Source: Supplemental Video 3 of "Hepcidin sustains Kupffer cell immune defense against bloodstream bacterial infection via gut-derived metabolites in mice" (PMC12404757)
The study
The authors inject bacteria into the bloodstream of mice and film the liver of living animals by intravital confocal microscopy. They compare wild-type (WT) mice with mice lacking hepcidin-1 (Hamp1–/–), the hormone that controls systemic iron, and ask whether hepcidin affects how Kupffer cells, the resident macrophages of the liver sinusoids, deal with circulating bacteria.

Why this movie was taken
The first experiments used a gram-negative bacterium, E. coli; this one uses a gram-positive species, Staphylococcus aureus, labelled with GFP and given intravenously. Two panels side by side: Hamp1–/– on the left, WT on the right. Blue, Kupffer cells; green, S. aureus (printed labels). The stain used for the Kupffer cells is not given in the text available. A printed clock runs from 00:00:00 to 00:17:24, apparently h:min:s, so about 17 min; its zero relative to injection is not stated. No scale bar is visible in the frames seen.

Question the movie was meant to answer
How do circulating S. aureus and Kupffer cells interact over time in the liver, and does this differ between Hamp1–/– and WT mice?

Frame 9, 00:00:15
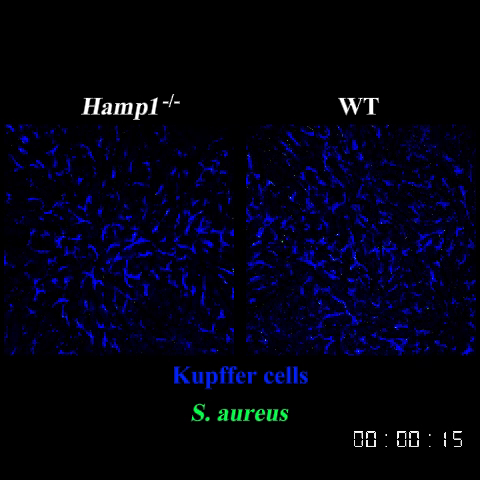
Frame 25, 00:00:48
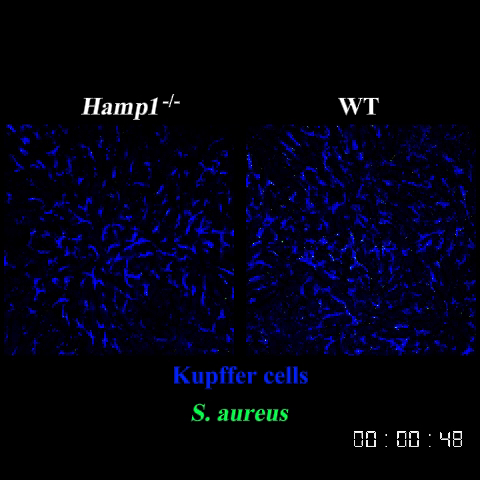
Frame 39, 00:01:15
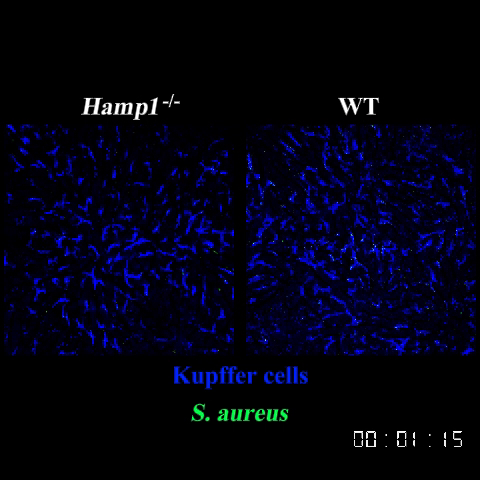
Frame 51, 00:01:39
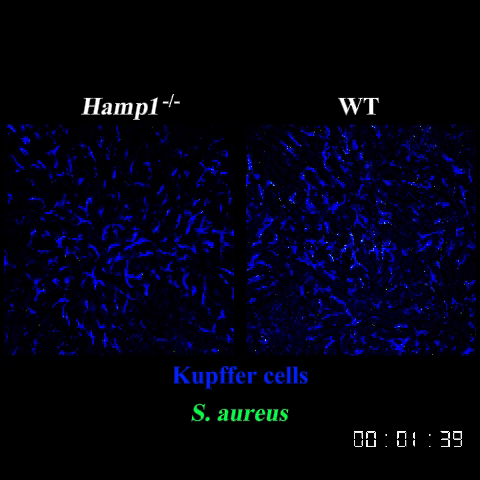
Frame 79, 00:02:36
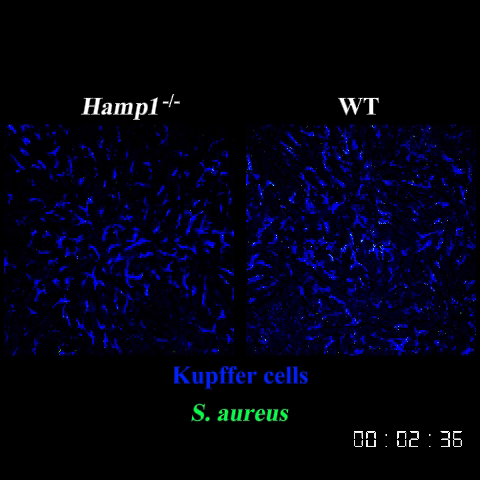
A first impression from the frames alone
Kupffer cells without hepcidin catch few S. aureus but hold most of what they catch: the deficit is in stable binding, not retention. Frames: WT cells rise quickly to about 150 steady GFP sites by 2:36 and level near 165-180. Hamp1-/- cells rise to about fifty by 6:48-9:00, then stay at forty to forty-five. In both livers most sites persist from one checkpoint to the next. The lower label coverage in the mutant (a quarter to a third less) is too small to explain a three- to four-fold gap. Inference: hepcidin loss lowers the chance that an arriving bacterium becomes firmly bound, while holding is largely intact. This points to recognition or the state of the capturing cell (for example CRIg level, complement deposition or Kupffer cell maturity) rather than adhesion strength after binding. Limits: one field per genotype, injection timing unknown and delivery not measured.

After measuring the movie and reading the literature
Fewer staph caught; binding-only defect not shown
In one field per genotype, liver macrophages without hepcidin carry fewer staphylococci, as the authors already report, but the number of arriving bacteria is unknown and early captured spots are lost more often over 8-14 minutes, so a fault in binding alone with normal holding is not shown.

Kupffer cells (KCs) sit in the liver sinusoids and pull bacteria from the blood. The first reader proposed that without hepcidin they bind fewer arriving S. aureus but hold them normally. The decisive test, capture per arriving bacterium in several mice, cannot be run: delivery and injection time are unknown, and there is one field per genotype.

What is seen is a lower number. Steady green sites in WT rise from 63 to 176 by 2.6 min and stay there; in Hamp1-/- they rise from 23 to 78 by 9 min and settle at 60-70. The gap runs from 2.5-fold to over 10-fold with threshold and shrinks per labelled KC pixel. The authors' own plot over 8-10 mice per group reads about 0.67 vs 0.83 per KC (Fig. S4B), so this pair is extreme. Among the paper's direct E. coli comparisons, 1 of 2 fields repeats the deficit; in Video 6 the Hamp1-/- control ends higher, against the group data.

Binding: brief green events away from KCs, a rough proxy for free bacteria, are 1.9-3.7 times denser in WT, with no events in an inverted control. At thresholds 8-12 this exceeds the steady-site gap per KC pixel (1.5-2.2), at 15 it is similar (2.4 vs 2.7), but at 20-25 the steady gap is larger (4.0-6.2 vs 1.9-2.3). The proxy therefore neither demonstrates nor excludes a per-arrival deficit; it shows that supply differed visibly.

Holding: on KCs with stable blue, 38 of 40 mutant and 125 of 136 WT sites persist from 2.6 to 5.2 min, and track survival is alike. To 17 min, the mutant keeps 15 of 26 against 118 of 130, and from 9 min 55 of 69 against 147 of 155, with non-overlapping intervals. So "holding intact" is true for minutes and contradicted over 8-14 min. The loss may be partly artefact: the mutant image changes more (blue correlation 0.67 vs 0.90) and its sites are dimmer. Video 2 agrees in direction, Video 6 does not.

Display gain alone is unlikely, since brief events are no dimmer in the mutant, though a twofold handicap would erase the per-area gap.

Mechanism is untested here. The paper attributes the deficit to smaller KCs shaped by a gut-derived metabolite; Itgam is reduced, and CRIg is not in its heatmap. A binding defect under flow is known for Crp-/- mice and pneumococci.

Verdict: a published deficit, exaggerated in this pair of fields; binding-not-retention is not supported. Faster imaging, co-injected beads and several mice would decide it.

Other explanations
1. First reader: binding impaired, holding intact (about 15%). For: holding alike to 5-9 min (38/40 vs 125/136; 31/35 vs 128/136), similar track survival, and at thresholds 20-25 a steady gap larger than the supply proxy. Against: at thresholds 8-12 the steady gap is smaller than the proxy gap; 15/26 vs 118/130 kept to 17 min.
2. Both capture and longer holding or accumulation reduced (about 25%). For: the three 17-min comparisons have non-overlapping intervals after restricting to stable blue; dim-site bin 50% vs 82%; Video 2 agrees in direction. Against: mutant field changes layout or plane, sites are dimmer and fewer, tracks last as long, Video 6 disagrees.
3. Display gain or focus alone (about 10%). For: WT green fluctuation (0.64 vs 0.31) and blue background (21-24 vs 10-12) are doubled; a twofold threshold handicap brings the per-KC-pixel ratio to about 1. Against: brief events are not dimmer in the mutant (median 15.4 vs 13.2; 19.4 vs 19.0); group data agree in direction.
4. Different start relative to injection. Cannot be run: the clock zero is not given; both panels start non-zero and WT rises faster.

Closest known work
Nearest: PMC12404757 (opened; source paper): same mice, bacterium and reduced capture by KCs. Left as new: only the split into arrival, binding and holding, which this movie does not settle.
PMC7880414 (passages opened): intravital imaging in acute liver injury shows fewer captured E. coli with unchanged KC number; capture defined as more than 2 min on a KC; different cause and bacterium.
PMC12705745 (passages opened): pneumococci tether to WT KCs but pass KCs in Crp-/- mice, with CRIg and CR3 involved; a binding-step defect under flow, on the opsonin side.
PMC6783440 (abstract only): C3 and CRIg needed for KC capture of Cryptococcus.
PMC9342791 (abstract only): capsule type determines KC capture of Klebsiella.
PMC5556331 (abstract only): Hjv-/- mice are susceptible to peritoneal infection, with impaired peritoneal phagocytes; different gene and site.

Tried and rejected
First counts used a crop that included the panel title; a constant 24 bright "spots" revealed it, and all counts were redone. My first reading, that the supply proxy covers the whole capture gap, held at thresholds 8-15 but failed at 20-25, and was narrowed. Raw persistence (27% vs 76%) was replaced by stable-blue, chance-corrected values. Display gain alone was judged unlikely, not excluded. Single-field genotype ratios proved unreliable (Video 6).

